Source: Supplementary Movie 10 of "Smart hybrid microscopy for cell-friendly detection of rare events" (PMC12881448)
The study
The authors build a microscope that watches living cells in phase-contrast, which needs little light, while a neural network scores each new image. The microscope adds fluorescence only when the score calls for it. They apply it to organelle contacts and to mitochondrial division.

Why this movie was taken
It is one of four example recordings used to check the network trained to recognise candidate mitochondrial division sites in phase-contrast. The cells are COS-7 (African green monkey kidney line) stained with MitoTracker, which labels mitochondria. Left panel: phase-contrast (gray), where the paper identifies tubular organelles as mitochondria and says spherical ones may be lysosomes or lipid droplets; orange overlay marks where the network's event score is above threshold. Right panel: MitoTracker fluorescence (magenta), black and labelled "inactive" when fluorescence is not being acquired. One frame per second, clock printed from 0 to 37 s. 63x oil objective. Scale bar 10 µm.

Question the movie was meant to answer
Where and when does the network flag an event, and what do the mitochondria at that place do in phase-contrast and in any fluorescence frames?

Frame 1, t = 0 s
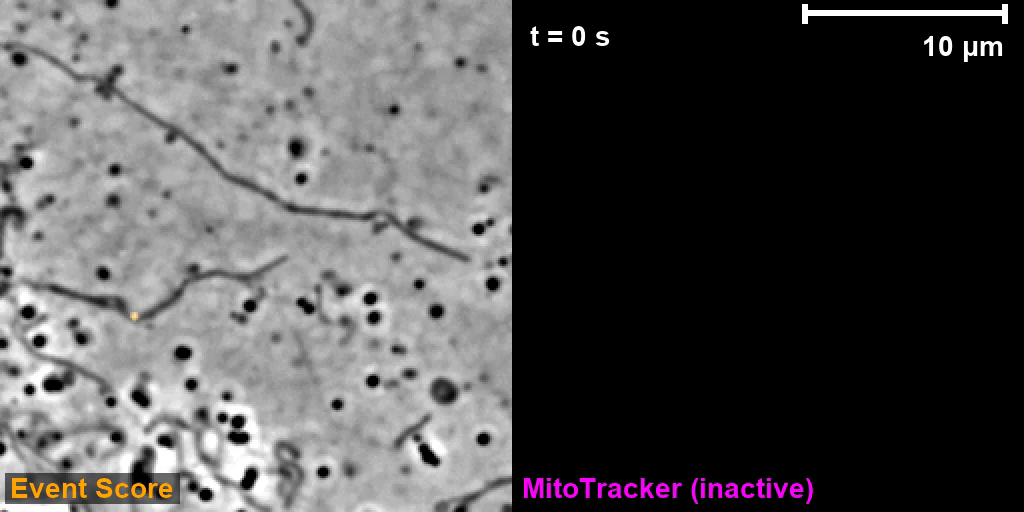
COS-7 cells spread very thin, so their mitochondria lie almost in one plane and phase-contrast can follow them unlabelled, because they are optically denser than the cytoplasm. Here a mitochondrion more than 20 µm long crosses the upper cytoplasm and a shorter, kinked one runs below it. Round dense bodies, possibly lysosomes or lipid droplets, are scattered between them, and organelles crowd together in the lower left, probably toward the thicker cell centre.

From other work, such tubules are kept in balance by fusion and division while motors pull them along microtubules. In division, ER and actin help to pre-constrict the tubule, then Drp1 assembles around it and tightens until the membranes part, usually within tens of seconds. The experiment asks whether shape alone betrays such a site early enough to call in fluorescence.

At the start the network already flags one small spot, at the sharp bend of the lower mitochondrion, where a thicker stretch meets a thinner arm. The tubule still looks continuous there, so no division has been seen. The bend could be a forming constriction, but also a kink from motor pulling or an anchoring contact. MitoTracker is not being acquired, so nothing yet shows whether the labelled matrix narrows at this point.

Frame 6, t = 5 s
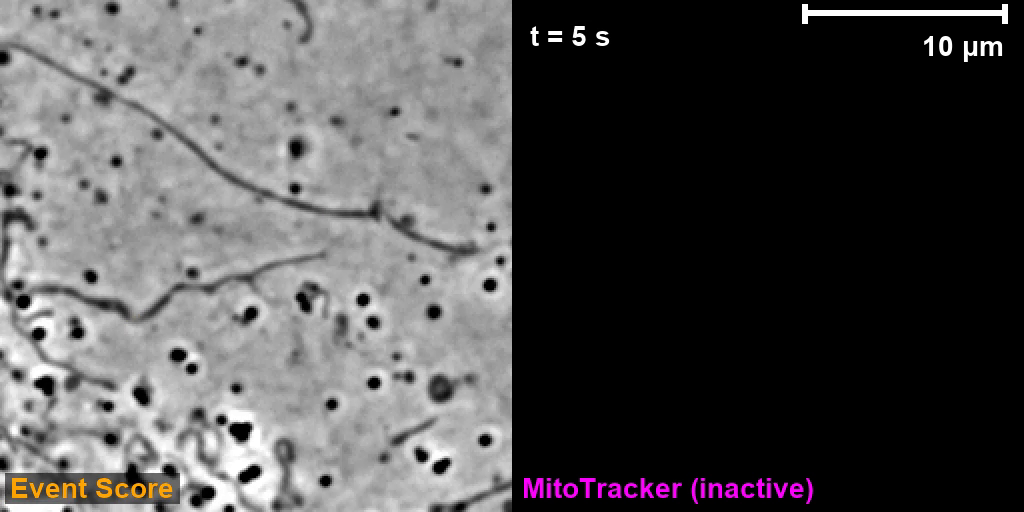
The lower mitochondrion is being pulled and reshaped while its bend stays almost in place. Its thin far tip holds still for about 2 s, then advances roughly 2 µm away from the bend by 5 s. That speed suits a kinesin-type motor on a microtubule, or tip attachment to moving ER, though neither is visible here. Nearby, a second kink sharpens and briefly sends out a thin spur at 2-3 s, which is gone by 4 s, so this membrane is under changing local forces.

The fixed bend suggests an anchor, but does not exclude constriction. Its vertex looks thin and pale beside the thicker arm, with no clear separation. The network's flag lapses, returns there at 3 s, then lapses again, so the site is a recurring candidate near threshold.

The long upper mitochondrion smooths its bends, probably as tension redistributes. By 5 s it looks faint beside a dense spot near its far end; this is unflagged, and one frame cannot establish a break. MitoTracker remains off.

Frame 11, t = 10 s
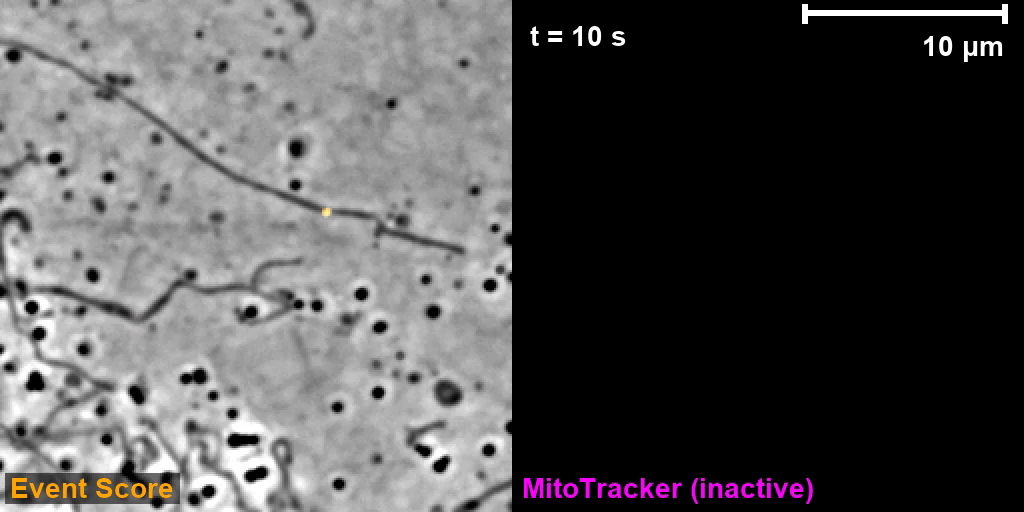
The lower mitochondrion is being pulled in two directions from a fork about 4 µm beyond its second kink, where a short side branch has been present since 0 s. Its far arm bows from 7 s and its faint tip reaches out until 9 s, then recoils about 2 µm by 10 s into a hook, as if a motor or ER attachment had let go. Meanwhile the side branch seems to reach about 2 µm from the fork toward a cluster of round dense bodies. Kinesin-driven pulling of a thin membrane tubule could produce this, though a second organelle lying against the fork is not excluded.

The original bend stays anchored and is flagged at 7-9 s, after a barely visible flag at 6 s, and its thin vertex still joins both arms at 10 s.

The network has also flagged the upper mitochondrion since 7 s, at a slight bend about 2.5 µm from the dense spot, where the tubule looks continuous. Beside the dense spot the tubule crosses in one smooth line at 8-9 s, so the faintness at 5 s was not a break. By 10 s the two stretches there are offset in a sharp step but still appear to touch. MitoTracker stays off.

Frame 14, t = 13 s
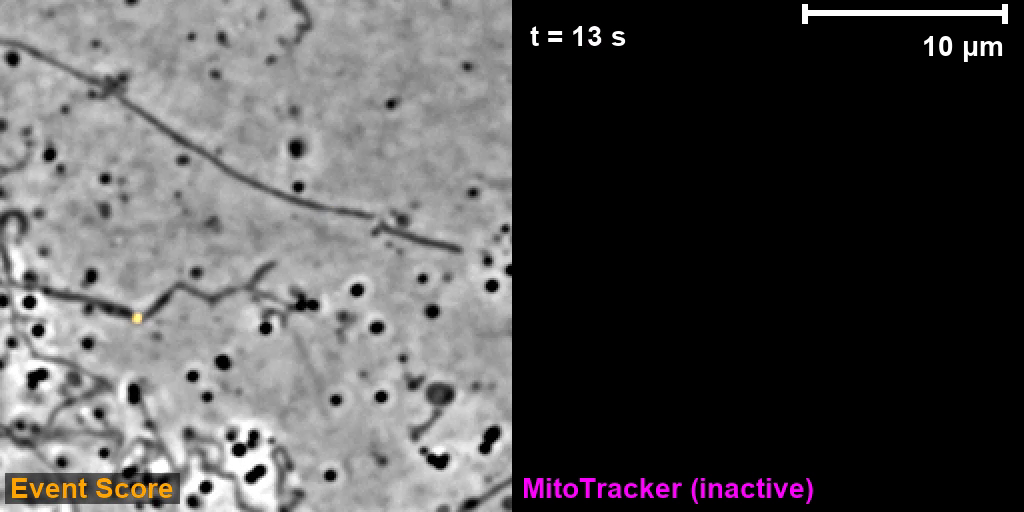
The lower mitochondrion continues to recoil after losing its outward pull. Its hooked far arm straightens into a short stub, drawing back just over 1 µm, mostly by 12 s, while the stretch between the second kink and the fork folds into a new sharp bend by 11 s. This zigzag probably reflects slack in a tubule still held at several points, though new sideways pulling could also make it. The side branch still reaches toward the dense bodies.

The original bend is flagged continuously from 11 to 13 s. Its thicker arm now looks blunt at the vertex, which fits local constriction or matrix bunching against an anchor, but the flag covers the critical junction, so separation cannot be judged.

The upper mitochondrion's flag persists until 12 s, then disappears while the tubule there remains continuous. At the unflagged step beside the dense spot, its two stretches look slightly separated at 13 s; division or two abutting mitochondria are possible, and MitoTracker remains off.

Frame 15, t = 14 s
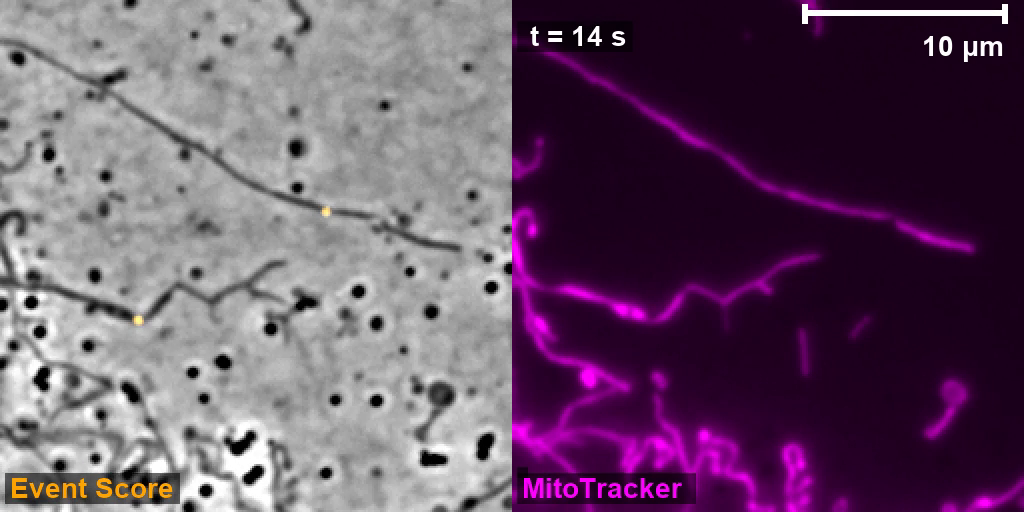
The lower mitochondrion is still one continuous compartment at the flagged bend. MitoTracker, now acquired, shows two bright swellings just before the vertex, then a thin, dimmer bridge into the next arm. Matrix is therefore unevenly distributed, nearly threefold between swelling and neck, as in pre-constriction, but stretching against an anchor could do the same; Drp1 is not labelled.

Farther out, the tip is advancing again, and a faint spur leaves the newer sharp bend, which favours sideways pulling over slack. The side branch is labelled for only about 1 µm, so its earlier apparent reach to the dense bodies was probably partly another structure. Most of those round bodies are unlabelled, consistent with lysosomes or lipid droplets.

The upper mitochondrion is continuous at its renewed flag. At the unflagged step, MitoTracker dips in a narrow notch to about half the tubule's brightness above background. The label does not disappear, so a thin matrix link may remain, although blur from the two ends could fill a very small gap. A narrowed neck, a recent division and two abutting mitochondria all remain possible.

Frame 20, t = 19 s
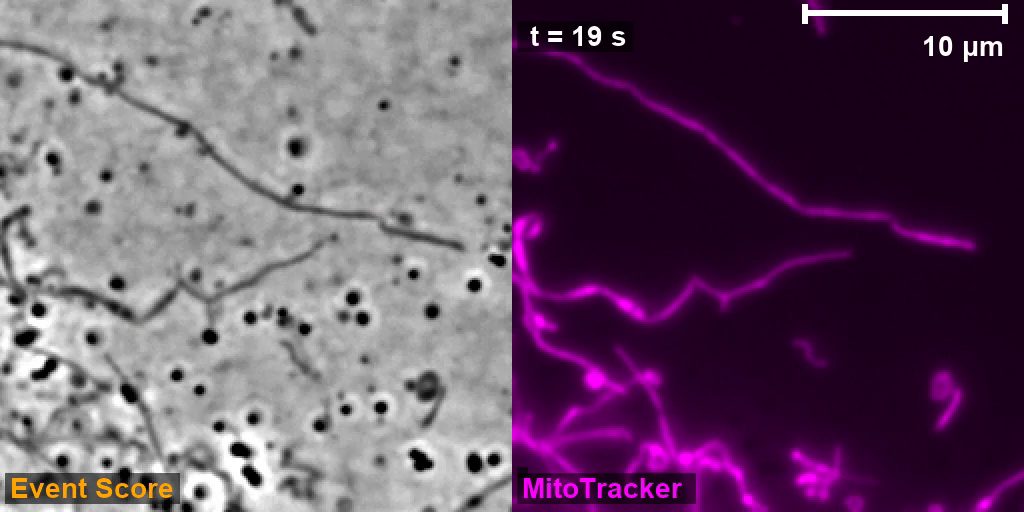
The lower mitochondrion is pulled outward again, yet the flagged bend does not divide. Its tip gains roughly 2 µm, mostly after 17 s, and the path from bend to tip lengthens from about 9 to 11 µm. MitoTracker falls along the outermost few micrometres as this happens, so the arm is probably being stretched thinner. The side branch shrinks into the tubule by 17 s. At the newer bend the faint spur lengthens to about 2.5 µm by 16-17 s, ending beside a round dense body, then its MitoTracker signal retracts to a stub. A thin tubule pulled by a motor, or tethered to that body, could behave this way; neither is labelled.

The bend is flagged until 18 s, only faintly at 15 s, and clears at 19 s with matrix still crossing it. The swellings persist nearby, so this may be a stable or stalled constriction, or simply an anchored kink.

The upper mitochondrion's flag ends after 17 s, also without a break. At its unflagged step the dim label persists at half to three-quarters of the tubule's brightness, and the stretches do not drift apart, which favours a continuous, narrowed link. Small detached mitochondria tumble within seconds, apparently untethered.

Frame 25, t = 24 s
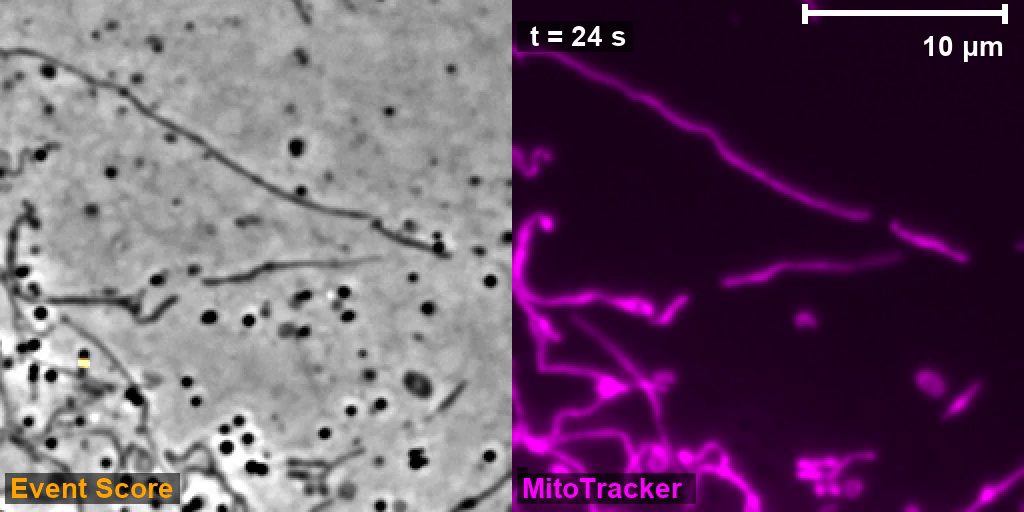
The lower mitochondrion comes apart, but at its second kink, not at the repeatedly flagged bend. Its outer arm is first pulled taut: from 22 to 23 s the newer bend unfolds and the tip advances over 1 µm while phase-contrast still shows continuity. MitoTracker shows no distinct notch at the kink at 22 s, a gap of about 1 µm at 23 s, and by 24 s both signals are interrupted, with the ends about 1.5-2 µm apart. The inner piece shortens toward the bend, whose swelling persists, so that bend was more likely an anchor than the division site. In COS-7 cells kinesin pulling drives fission of thin mitochondrial tubules with Drp1 and ER (PMC10998583), so division under tension is plausible here. A break within 1 s without a resolved neck leaves mechanical rupture open.

The upper mitochondrion separates at its step, flagged briefly at 20 s. Its matrix link stays well above background until 23 s, and phase-contrast shows one S-shaped tubule at 22-23 s; a gap of roughly 1 µm opens at 24 s. This favours division over two abutting mitochondria. Phase-contrast still shows little gap, perhaps because the panels were captured moments apart.

The second kink is unflagged as it separates; the flag at 24 s lies elsewhere, beside a dense body.

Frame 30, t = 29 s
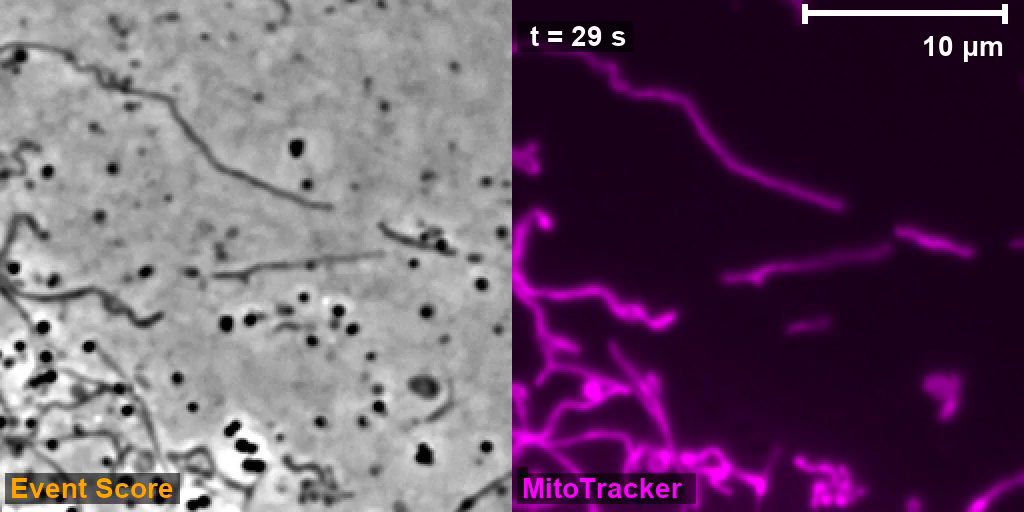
Both mitochondria now behave as separate pieces that have lost shared tension. The long upper mitochondrion recoils about 1-1.5 µm from its step, mostly by 27 s, and folds into waves farther back, while the short distal piece stays nearly put. The gap reaches about 2.5 µm in both phase-contrast and MitoTracker. Recoil and buckling suggest the two stretches were mechanically joined, favouring division, though two tethered mitochondria letting go remain possible.

The lower mitochondrion's outer piece moves outward roughly 1 µm by 26-27 s. Matrix gathers near its broken end and its tip thins to a faint thread that runs up against the upper distal piece at 25-27 s, their labels meeting. It then slides back and separates by 28 s, so this was a passing contact or overlap without lasting fusion. The reversal probably reflects competing motors or attachment to moving ER. The inner piece arches just before the old flagged bend, while the bend's trough stays nearly in place. More matrix now crosses that bend than before the break and the swelling evens out, as expected once tension is released, further supporting an anchored kink rather than a committed division site.

The network flags nothing from 25 to 29 s, when the separated ends no longer form a constriction.

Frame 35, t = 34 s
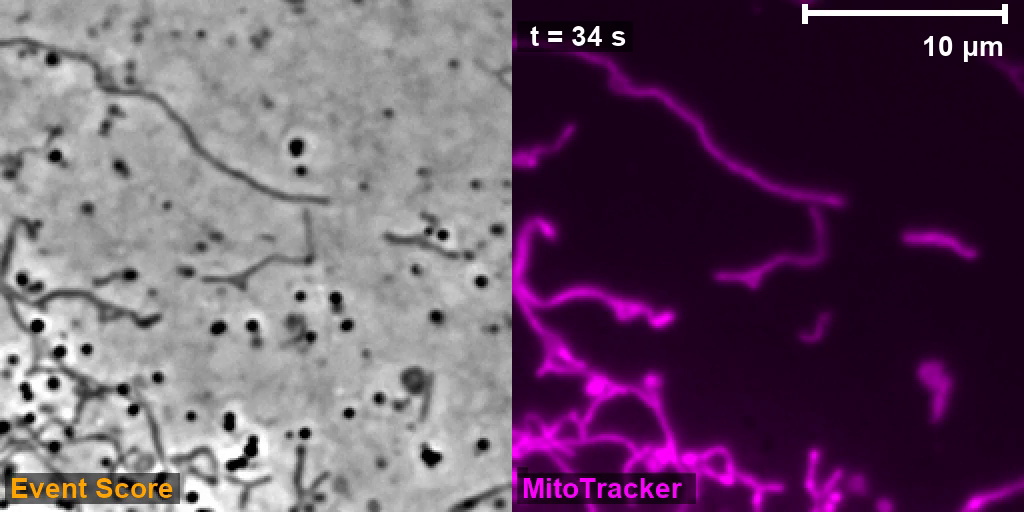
The outer piece of the lower mitochondrion is redirected from its old path toward the end of the upper mitochondrion. Its tip draws back from 30 to 31 s and a small sideways step appears at 32 s. By 33-34 s its end runs about 2.5 µm at a right angle. Total length barely changes, so this is existing tubule being bent and repositioned rather than growth. A small dense body has sat on the tubule since about 29 s, and the corner forms exactly there, so it may mark a tether or pivot; a motor switching to a crossing microtubule or a moving ER contact could supply the pull. At 34 s phase-contrast still shows a narrow pale gap to the upper tubule, but the MitoTracker signals run together with only a slight dip. The two are therefore in contact or within about 0.5 µm, which can precede fusion but does not show it.

The outer piece's broken end has also formed a short side stub, briefly many-pointed at 31-32 s.

The upper mitochondrion's gap widens to roughly 3 µm, so its separation persists. Matrix still crosses the old flagged bend of the lower inner piece as fully as at 29 s. A swelling beside it broadens at 31 s and is drawn into a step and then a small web, but the thin neck does not re-form. The network flags nothing, even at the new close approach.

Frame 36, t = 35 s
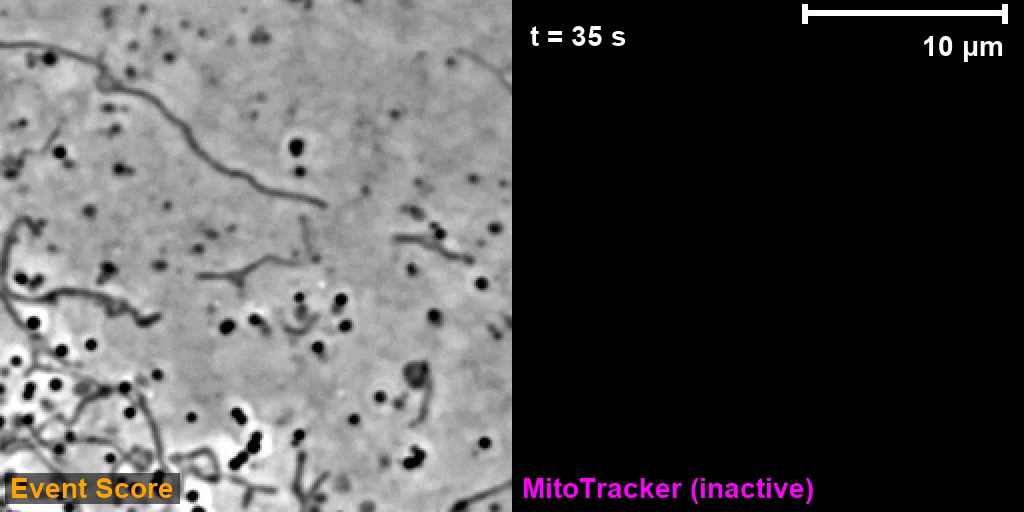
The outer piece of the lower mitochondrion keeps its right-angled arm toward the upper mitochondrion but now draws off slightly. In phase-contrast the arm tilts, and its tip lies roughly 1 µm from the upper tubule instead of about 0.5 µm. The close approach has therefore not become a lasting junction and may be a passing encounter driven by a motor or moving ER. The small dense body that sat on the corner has slipped about 0.3 µm off it, and the corner now looks very faint. Part of its earlier darkness was therefore probably that body rather than the tubule. A thinned neck, a new break or slight defocus could also make it faint, and one frame cannot separate these.

The upper mitochondrion's detached distal piece shifts about 0.5 µm farther away, as expected for independent pieces. The inner piece below keeps its irregular end near the old bend.

MitoTracker acquisition has stopped, about 10 s after the last flag, so its absence is not a loss of mitochondrial label. Without it, matrix continuity at the faint corner cannot be tested. The network leaves that corner unflagged.

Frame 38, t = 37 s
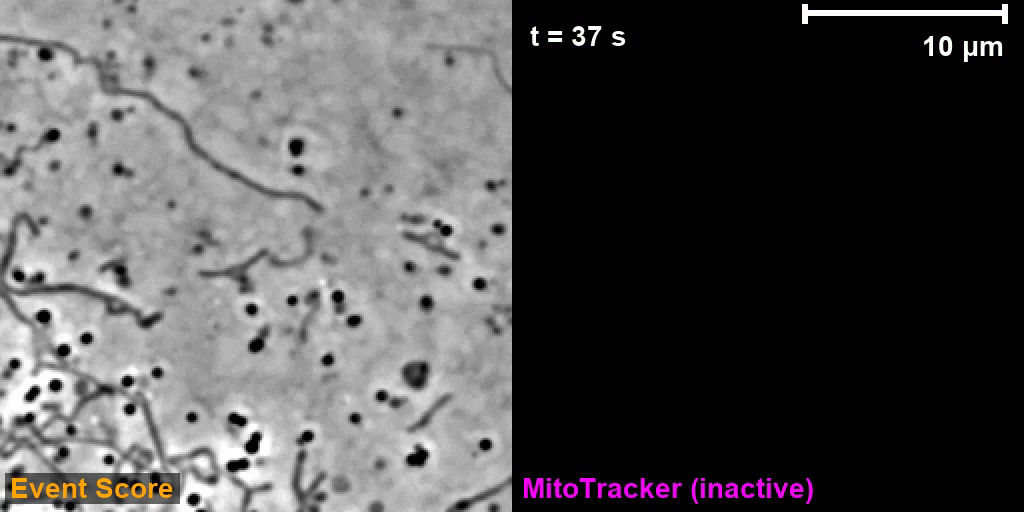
The outer piece of the lower mitochondrion relaxes away from the upper one without visible fusion. Its right-angled arm rounds into a hook by 36-37 s, and its tip draws back about 0.5-0.7 µm while a small dip forms behind the curve, as expected if a motor or ER attachment eased its pull. The corner that looked faint at 35 s now appears continuous, so a new break there is unlikely. The small dense body keeps moving away from it, about 0.5 µm in 2 s, while the sharp corner relaxes, which fits a released tether but could be coincidence.

Both earlier separations persist to the end: the upper gap is now about 4 µm, and the lower inner piece keeps its irregular end and small web near the old bend. Lasting, independent movement supports division at both places, though without Drp1 label the mechanism stays unproven, and two abutting mitochondria parting remains possible for the upper one.

The network flags nothing and MitoTracker stays off. Its most persistent flag therefore marked a bend that never divided; the upper step was flagged briefly before parting, while the lower break was unflagged as it opened.

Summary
COS-7 mitochondria are tubules whose shape reflects pulling, anchoring, fusion and division. From other work, motors and moving ER supply much of the force, and Drp1 completes constriction. None of these is labelled here.

From 0 to 13 s, the lower mitochondrion bends, extends and recoils around an almost fixed bend, while the upper one develops an offset step. MitoTracker, acquired from 14 to 34 s, shows matrix crossing the lower bend beside bright swellings, and a dim link at the upper step that stays well above background until 23 s.

At 22-24 s the lower tubule is pulled taut and parts at its second kink, leaving ends 1.5-2 µm apart. By 24 s the upper tubule also opens at its step. Its long piece then recoils and buckles, and the gap reaches about 4 µm by 37 s. The lower bend fills with matrix once tension is lost. The lower outer piece touches or overlaps the upper distal piece at 25-27 s, then at 33-34 s turns toward the long upper piece, with MitoTracker signals meeting at 34 s. It leaves both without visible fusion. Division is probable at both places; its mechanism is unproven.

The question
Partly answered. The network most persistently flags the lower bend: 0, 3 and 6-9 s, then 11 to 18 s, very faintly at 6 and 15 s. That bend stays continuous in phase-contrast, and from 14 to 34 s matrix crosses it. It also flags an upper bend from 7 to 12 s and from 14 to 17 s, without a break there. The upper step is flagged only at 20 s and separates by 24 s. The lower kink parts at 23-24 s and is never flagged. The 24 s flag lies beside a dense body; none follows. Fluorescence was on in time for both separations, but every flag before it started marked a place that did not divide. The movie does not say which flag started it. Frames at 19, 24 and 34 s show this best.

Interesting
The lower tubule parts at a mobile kink just after it is pulled taut, about 3 µm from the anchored bend and with no matrix notch resolved there 1 s earlier. In COS-7 cells kinesin pulling causes Drp1-linked fission of thin tubules (PMC10998583), and external force on mitochondria rarely divides them without Drp1 (PMC5679753). Tension triggering division is moderately plausible from one event. Imaging Drp1 and ER, while depolymerising microtubules or depleting Drp1, would separate division from rupture.

Both separations occur about 10 s after MitoTracker excitation starts. Light stress could contribute, but this is weakly supported: the upper step existed at 10 s, and two events may coincide by chance. Comparing division rates in matched phase-contrast-only, low-dose and high-dose recordings would test it.

The lower outer arm is almost evenly labelled at 14-16 s and dims toward its tip only as the tubule lengthens from about 9 to nearly 12 µm by 22 s. Stretch thinning explains this better than a membrane-potential difference. Imaging an outer-membrane marker with a matrix protein would test whether matrix is left behind as the tubule is drawn out.

